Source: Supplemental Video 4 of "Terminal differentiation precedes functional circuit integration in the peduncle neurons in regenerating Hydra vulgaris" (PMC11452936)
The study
The authors cut transgenic Hydra in half midway between head and foot, discard the lower half, and image the foot end of the upper half as it regenerates over about 44 h. They follow calcium activity and a marker of one neuron type, the ec5 neurons of the peduncle (lower stalk).

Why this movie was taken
It is one of three clips of the regenerating foot at successive time points; this one is labelled -4h, relative to a reference time the authors set for each animal, not to the cut. All neurons carry the calcium sensor GCaMP7s (green, brighter when calcium rises); nuclear tdTomato (magenta) marks ec5 neurons. Imaging is volumetric light-sheet (SCAPE), about 1.3 volumes per second, with the animal between coverslips. Three views of the same volume: XZ (top left), YZ (top right), XY (bottom left), apparently maximum projections. Scale bar 100 µm. Playback 1X; no running clock.

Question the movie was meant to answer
At this time point, which markers are visible in the regenerating foot, and how does the activity of individual neurons compare in timing?

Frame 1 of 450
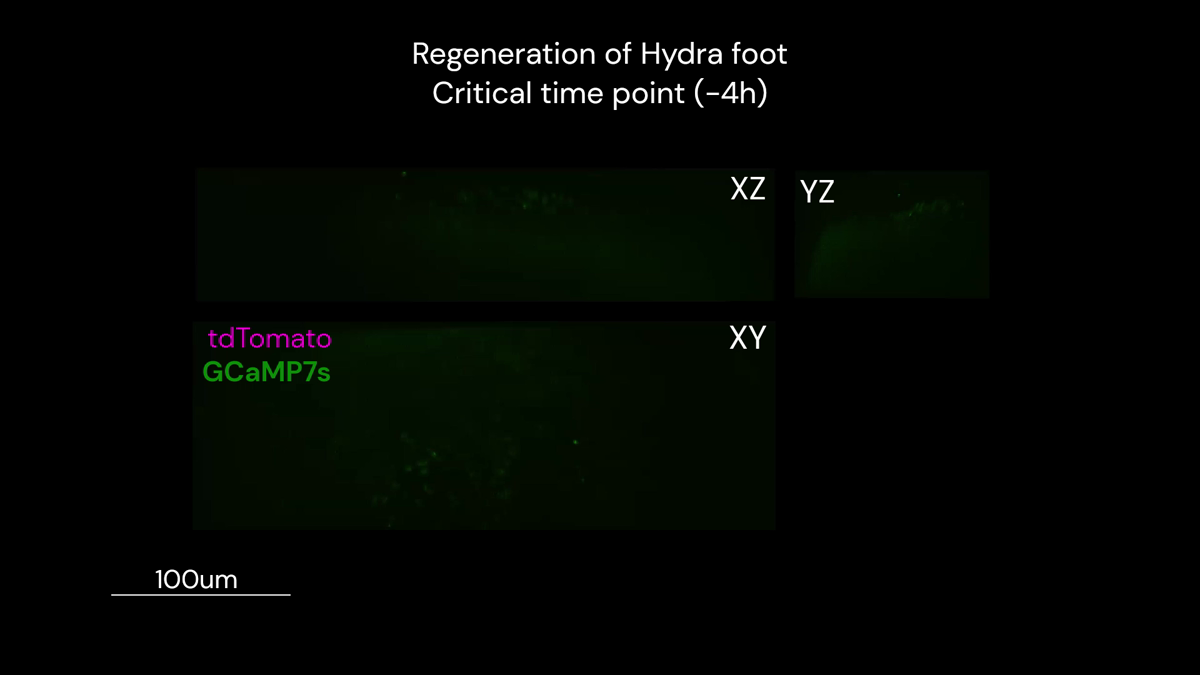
A Hydra polyp is a two-layered epithelial tube whose neurons form diffuse nets in ectoderm and endoderm, with no brain. From other work, the ec5 neurons of the peduncle belong to the ectodermal contraction-burst circuit, along with the ec1 neurons of the body column. All ec5 neurons of an intact foot fire together, and the epitheliomuscular cells shorten the animal (PMC8144215). The cut removed the original peduncle, so former mid-body tissue must take on foot identity and rebuild its ec5 population, from interstitial stem cells or possibly by converting existing neurons. The movie asks whether neurons here already carry the ec5 marker, and whether they fire together or separately.

The regenerating tissue already contains a loose group of GCaMP7s-marked spots, probably neuronal cell bodies. About half a dozen stand out as brighter and may hold raised calcium or simply express more sensor; one frame cannot say which, nor whether the group is active or at rest. In both side views most of these spots lie in a thin layer near one surface, which fits a net in one epithelial layer, probably ectoderm. The diffuse deeper glow is probably out-of-focus light or autofluorescence. No clear tdTomato-positive nuclei stand out, so mature ec5 identity is not evident, although weak expression could be missed. Synchrony cannot be judged from one frame.

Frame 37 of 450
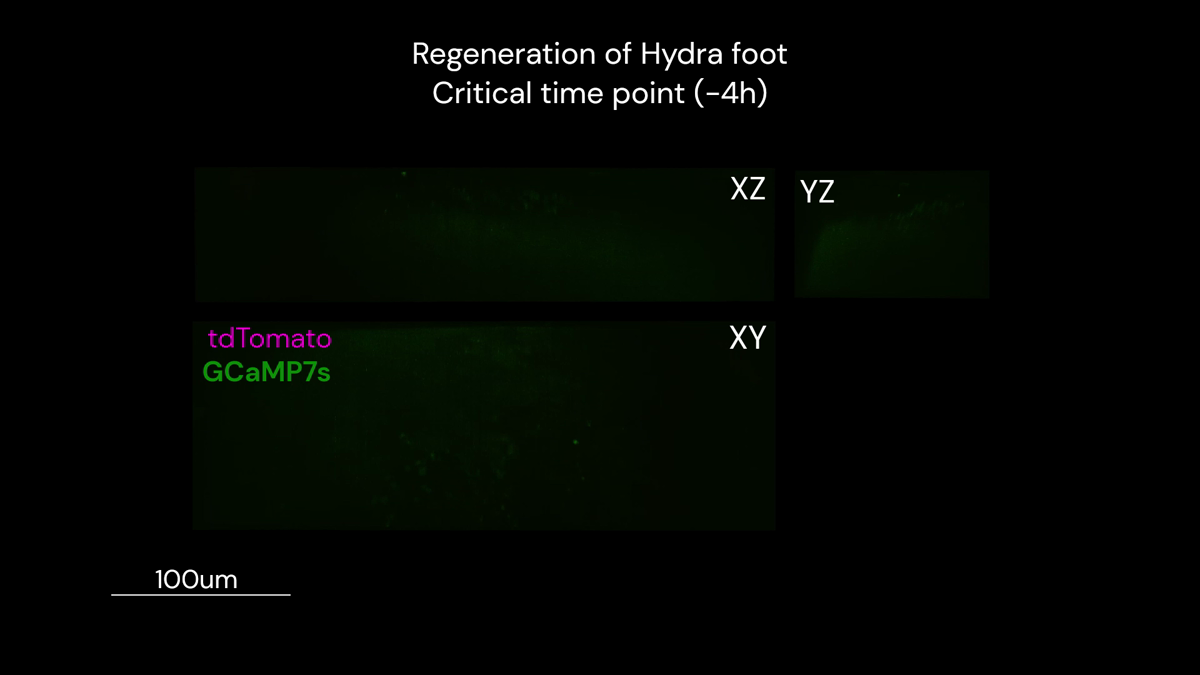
Calcium is probably falling across much of the neuron group, as if these cells were recovering from activity that began before the clip. The brightest GCaMP7s-marked cells of the first frame lose between a third and two thirds of their contrast. One cell at the edge of the group does not join the decline and is, if anything, easier to see. The isolated bright spot beside the group loses only about a tenth, which argues against a general loss of focus; it may be a cell with steady calcium or simply a bright particle. The very first frame is coarsely compressed, so the exact size of the fall is uncertain.

A mostly shared decline hints at common activity but does not prove synchronous firing, because the rise was not seen and GCaMP7s decays slowly enough to blur small timing differences. The cell that stays up already suggests that the group is not moving as one. The spots hold their positions to within about 1 µm, so the tissue shows no contraction here. No tdTomato-positive nuclei stand out, so none of these neurons can yet be identified as ec5.

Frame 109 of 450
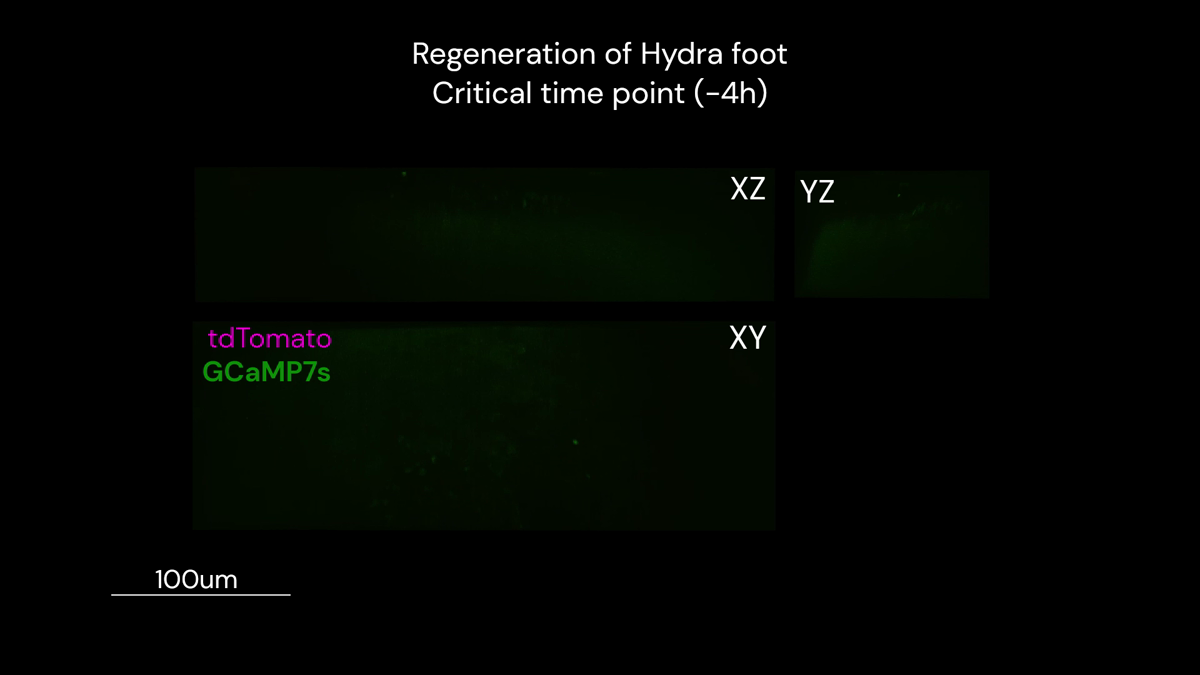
One neuron begins to raise its calcium while most of the group keeps falling. A GCaMP7s-marked cell inside the group sinks to about two thirds of its level by mid-interval, then is nearly twice as bright by the end, in the face-on view and in the side view alike. Another cell about 15 µm away also recovers some contrast. A third, lying between these and almost touching the first, stays level or drops slightly, and the cell at the edge of the group goes the other way: it holds up through most of the interval and then loses more than half of its contrast.

Neighbours in one small patch of net are therefore moving in opposite directions, which a shared event, bleaching or uneven illumination would not easily produce. This is the first real sign that these neurons are not locked to a common rhythm, although faint cells are refreshed only about every 36 frames by the compression, so fast timing is lost.

The isolated bright spot loses only a little. The cells keep their positions to within 1–2 µm, so the epitheliomuscular cells are not shortening the tissue, as expected if the contraction-burst circuit is silent. Still no tdTomato-positive nuclei are evident, so ec5 identity remains undetected.

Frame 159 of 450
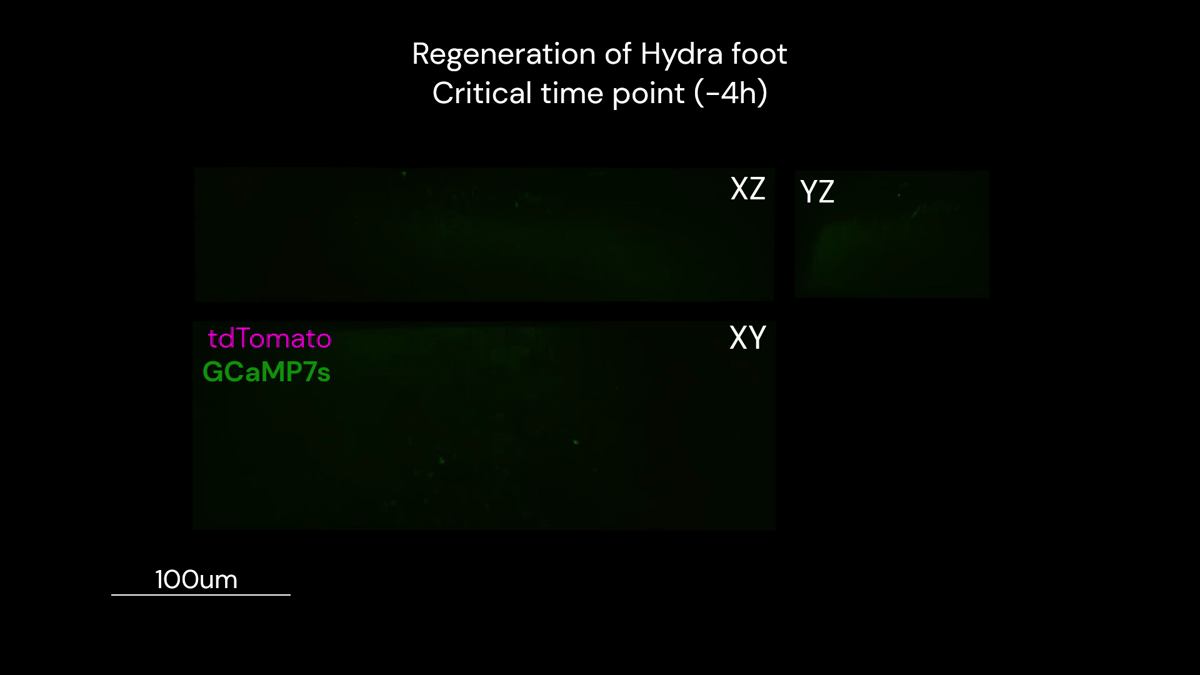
One neuron keeps raising its calcium while most of those around it dim. The brightest GCaMP7s-marked cell gains roughly half again over the interval, in the face-on and side views, and a close neighbour loses about a fifth; cells on the far side of the group stay near their earlier low level. A single cell climbing among falling or flat neighbours fits independent activity better than a shared burst. Higher sensor expression alone would make the cell bright but would not make it brighten.

The neurons also shift together by about 5 µm. Cells nearer one flank move slightly across the main direction and those at the other flank move the opposite way, so the tissue is swinging by a few degrees as it slides, and the cells do not draw together. No shared calcium rise accompanies the movement, so a contraction burst by these neurons is unlikely. Activity elsewhere in the animal or passive drift could explain it.

The isolated bright spot does not move with them, and the side views place it outside the neuron layer. It is therefore probably a particle outside the tissue, and its steadiness says little about GCaMP7s bleaching. No tdTomato-positive nuclei stand out.

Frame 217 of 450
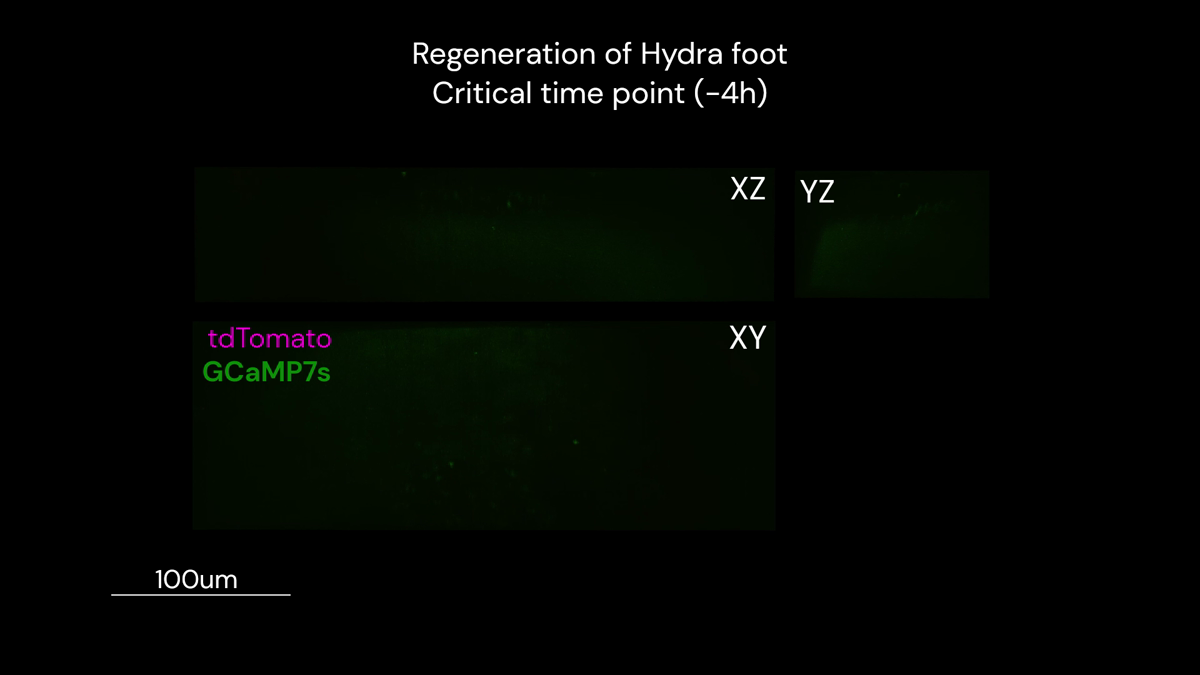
The most active neuron dips and then rises again, and a few others brighten with it this time. The prominent GCaMP7s-marked cell loses about a quarter of its contrast early in the interval, then recovers to at least its earlier level by the end, in both the face-on and side views. At the same refresh a cell on the far side of the group also becomes clearly visible, and some dim neighbours gain a little, while others do not change. That could be partial coupling within the group, or separate cells that happen to overlap. Fine grain also sharpens across the field at that moment, so the small gains in dim cells may be recovered detail rather than calcium; the dip and recovery of the bright cell are larger than that.

The tissue carries the neurons about 5 µm further in the same direction, gradually and without drawing together, which fits passive drift or a gentle swing better than a contraction burst.

A small GCaMP7s spot also appears at the end, away from the group and roughly 15 µm deeper than the main neuron layer. It could be an endodermal neuron firing separately, but one brief sighting cannot distinguish that from noise. No tdTomato-positive nuclei are evident.

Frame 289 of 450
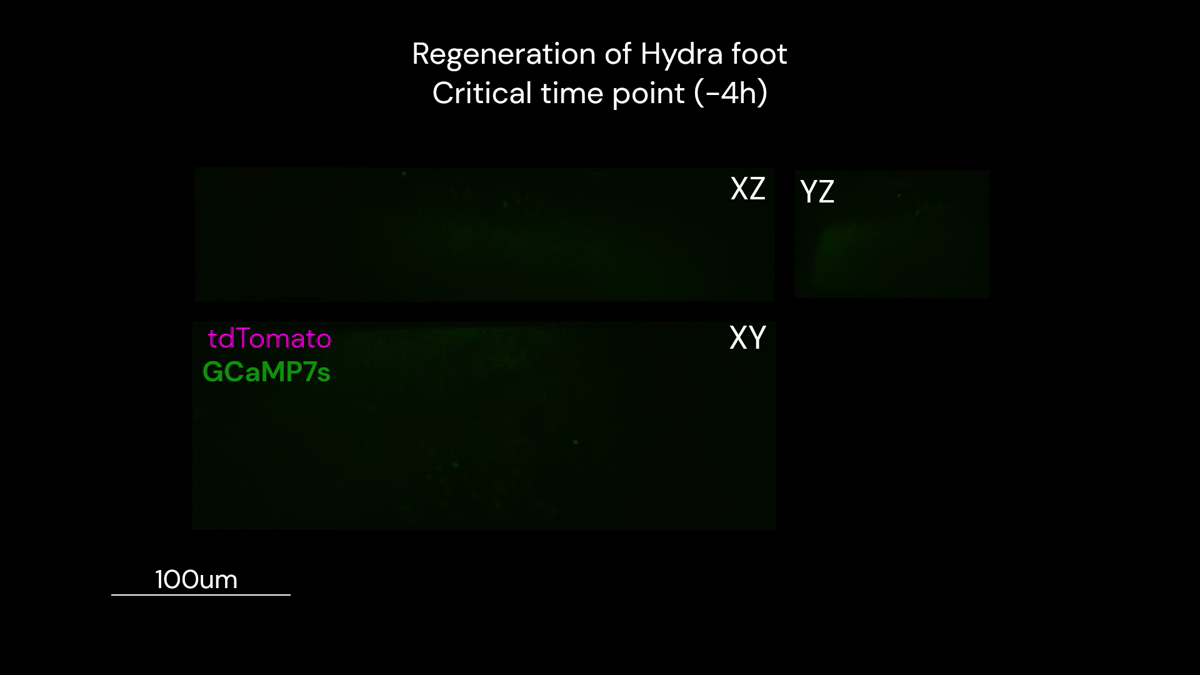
The neurons that brightened together now fade at different times, so the overlap seen in the last note does not become a shared, sustained rise. The far-side GCaMP7s-marked cell loses much of its signal first, in steps over the first half of the interval. The most prominent cell stays near its highest level meanwhile and drops by about a third only at the end, and a close neighbour holds until that same late refresh. Side and face-on views agree on the prominent cell's fall, and its depth does not change, so a small tilt is an unlikely cause. Staggered declines like these fit neurons that are not driven by one common signal.

The small deep spot disappears within a few frames and does not return. A neuron with slow-decaying GCaMP7s would more likely have left a fading tail, so it was probably noise or a passing particle rather than endodermal firing.

The tissue carries the neurons only about 2 µm further, slowing as it goes and without shortening, so the contraction-burst circuit is probably still silent. No tdTomato-positive nuclei stand out, so ec5 identity remains undetected.

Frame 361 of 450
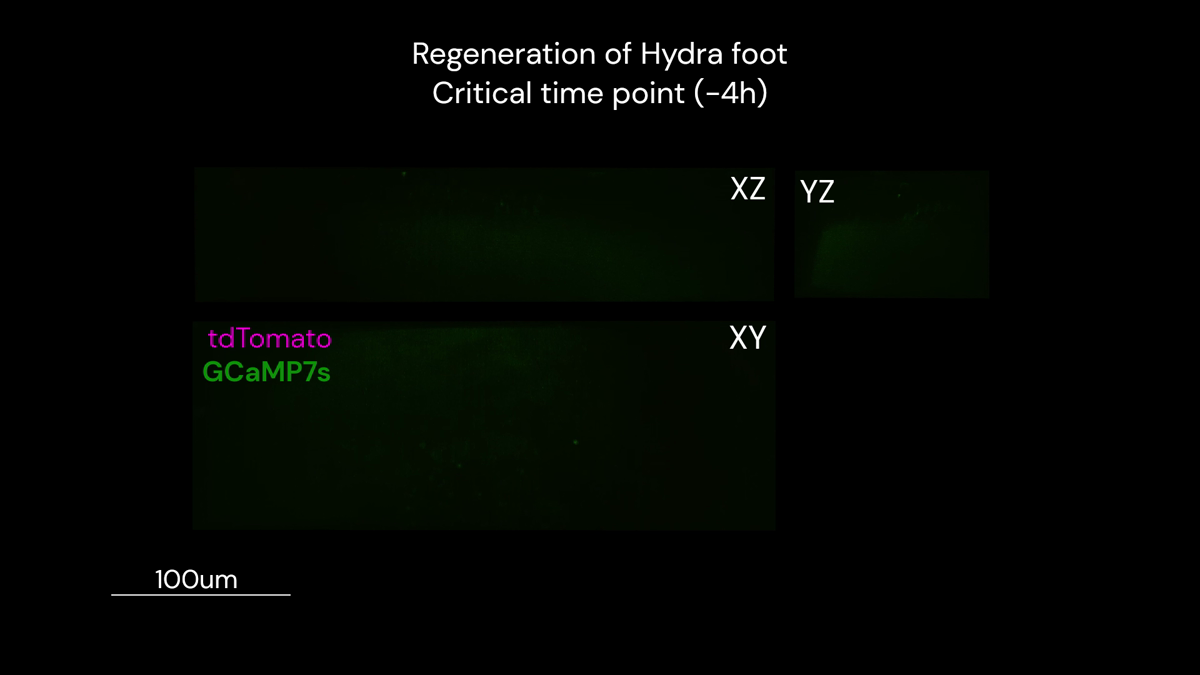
A second neuron now rises and falls on its own, which strengthens the case for unsynchronised activity. A GCaMP7s-marked cell about 30 µm from the most prominent one, on the far side of the group, brightens by more than half around frame 325 and is close to background again by the end. The side view shows the same cell coming up and disappearing, so it is not an accident of one projection. The prominent cell hardly changes while this neighbour peaks, then loses about 40% of its contrast in the second half. A cell near the opposite edge gets slightly clearer and stays so, and a close neighbour of the prominent cell sinks.

These neurons in one small patch thus follow different courses, as expected before they join a shared firing circuit. Both main falls become visible near frame 349, so they could share a cause; faint cells are refreshed too rarely to time them exactly.

The neurons drift only about 2 µm further, without drawing together, so there is still no sign of a contraction burst. No tdTomato-positive nuclei stand out, so these cells cannot be called ec5.

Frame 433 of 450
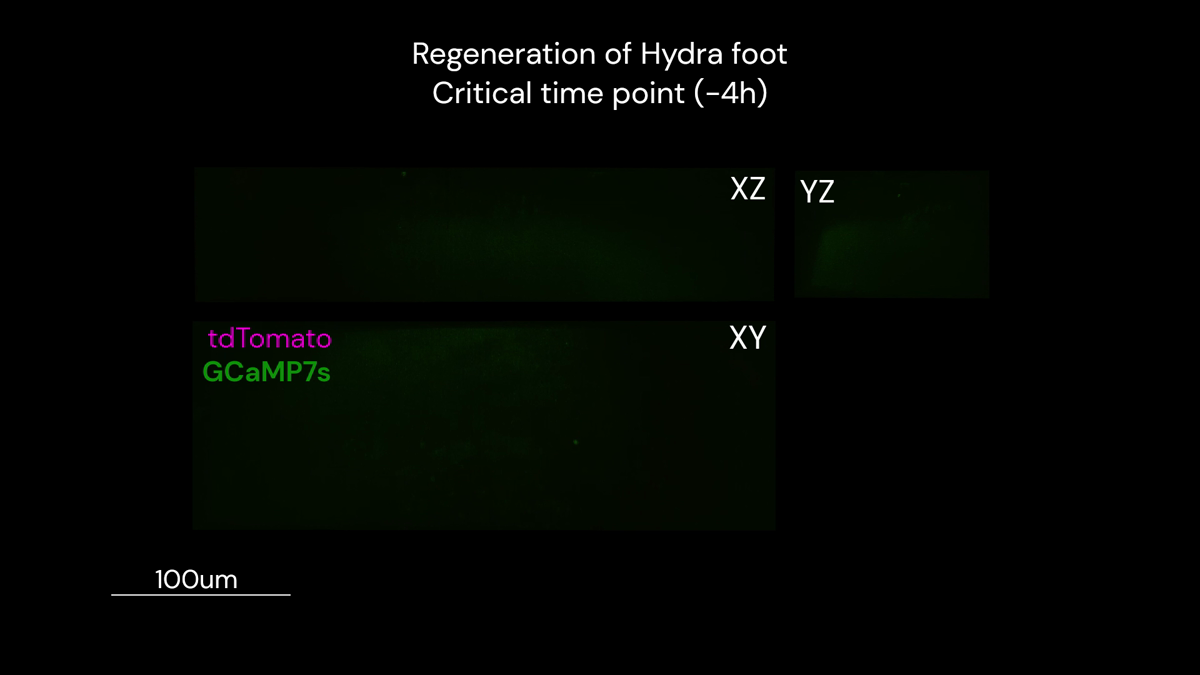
The last conspicuous neuron sinks to the level of its neighbours, probably because its calcium is returning to baseline. Its GCaMP7s signal survives the start of the interval and is lost by about frame 377, in both the face-on and side views. After that, at frame 397, a few dim neurons on the far side of the group become visible together; one is gone again within about 20 frames and the others by the end. The edge cell does the reverse, weakening while they are visible and partly recovering afterwards, and another dim cell barely changes.

These small rises are not far above the detection limit and show at a single refresh, so they could be a brief co-active subset or only recovered detail. They are too few to amount to the whole group firing as one. The prominent cell's decline, with the dim cells coming and going on other schedules, fits neurons acting separately; tilt or bleaching could contribute to the fading but not to the rises.

The neurons have almost stopped drifting and do not draw together, so there is no sign of a contraction burst. No tdTomato-positive nuclei stand out either. At -4h the tissue therefore contains GCaMP7s-marked neurons without detectable ec5 identity or whole-group synchrony, which would fit a circuit not yet rebuilt.

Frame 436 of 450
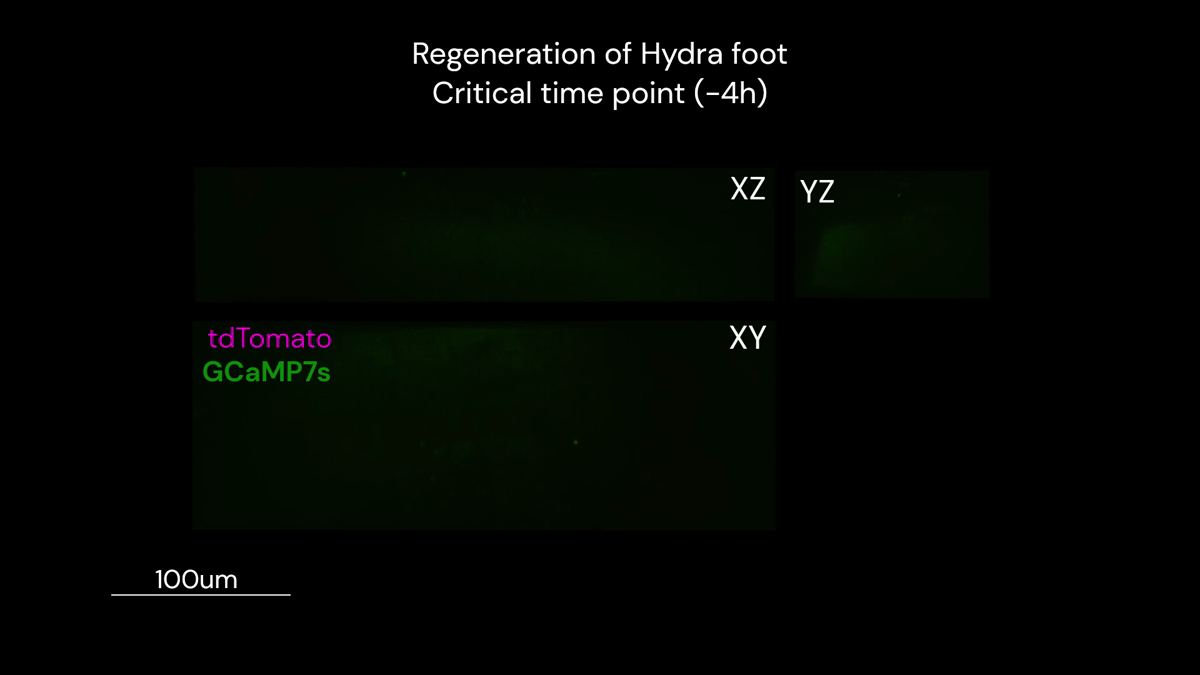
The neurons do not visibly change activity over these three frames. The few GCaMP7s-marked cells still detectable keep their positions and stay close to background, as expected if their calcium is near baseline. At about 1.3 volumes per second, so short an interval probably spans about one volume, too little for GCaMP7s to report a rise and decay.

Faint contrast softens slightly among the neurons, but also in the diffuse glow and across tissue without distinct cells, so compression is more likely than a shared fall in calcium. Dim cells can lose detail this quickly without any biological cause, so the fading of a dim cell alone is weak evidence. The case for separate activity rests instead on the cells that rose while their neighbours fell.

The tissue does not shorten, and no tdTomato-positive nuclei stand out, so there is still no sign of a contraction burst or detectable ec5 identity.

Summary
Hydra must rebuild a foot from mid-body tissue after the cut. From other work, the ec5 neurons of the peduncle all fire together, usually in step with ec1, and make the epithelium contract (PMC8144215). At -4h the regenerating foot already holds neurons, mostly in one thin layer, probably ectoderm. At frame 1 many show GCaMP7s signal, and most have faded by frame 109, probably as calcium fell from activity that began before the clip, though bleaching and lost faint detail may contribute. One neuron goes the other way: it falls until about frame 76, rises roughly threefold by frames 220–256, and is lost by about frame 377. Others follow their own courses: a far-side cell brightens near frame 217, another near frame 325, and a few dim cells briefly near frame 397. The tissue carries the neurons about 10 µm over frames 109–217 and about 4 µm more by frame 361, swinging by several degrees without shortening. I saw no tdTomato-positive nuclei, whole-group calcium rise or contraction burst, which fits a circuit not yet rebuilt. The clip has no clock, so times are frame numbers.

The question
The movie answers the first half clearly and the second reasonably well. GCaMP7s marks a group of neurons, best seen at frame 1, whereas no tdTomato-positive nuclei stand out in any frame. The study's 0h, +4h and uninjured clips show such nuclei plainly, so strong ec5 expression is absent here, though weak expression or a different display setting could hide some. The neurons are mostly not in step: the most active cell rises while its immediate neighbours fall or stay flat, and a second cell about 30 µm away rises and falls while the first is steady. Both changes appear in two projections and exceed the noise in nearby tissue. A few cells do brighten together near frames 217 and 397, so partial coupling is possible. Compression refreshes faint cells only about every 36 frames, so exact timing needs traces from raw data. My reading is unsynchronised activity, with moderate confidence.

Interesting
1. Many neurons are bright at frame 1 and then decline. Switching on the excitation light may have excited them, since blue light is known to activate neurons near the Hydra head and trigger the motor circuit (PMC8144215). Low confidence: bleaching would look similar. Recording from before light onset, varying the dark intervals and adding a calcium-insensitive reference would separate these.

2. One neuron stays bright for much of the clip while its neighbours do not. That may be repeated spiking blurred by slow GCaMP7s, or lasting raised calcium, for example in a cell that is differentiating or stressed. The rise and fall are clear; the cause is not. Faster imaging of that cell, then following it to see whether it gains the ec5 marker, would tell.

3. The tissue carries its neurons about 15 µm without a contraction burst. Distances between cells change little, so a swing or slide between the coverslips is more likely than strain, driven passively or by another part of the animal. Tracking epithelial landmarks while imaging calcium in muscle and the whole animal would decide.

4. GCaMP7s-marked neurons occupy the regenerating foot without detectable ec5 marker. They may be retained body-column neurons, such as ec1, or new neurons not yet expressing it. If they are ec1, their lack of synchrony would be notable, because ec1 neurons normally fire together. Moderate confidence in the observation, low in identity. An ec1 reporter, lineage tracing from before the cut and following the same cells to later time points would test whether they convert, are replaced or mature.

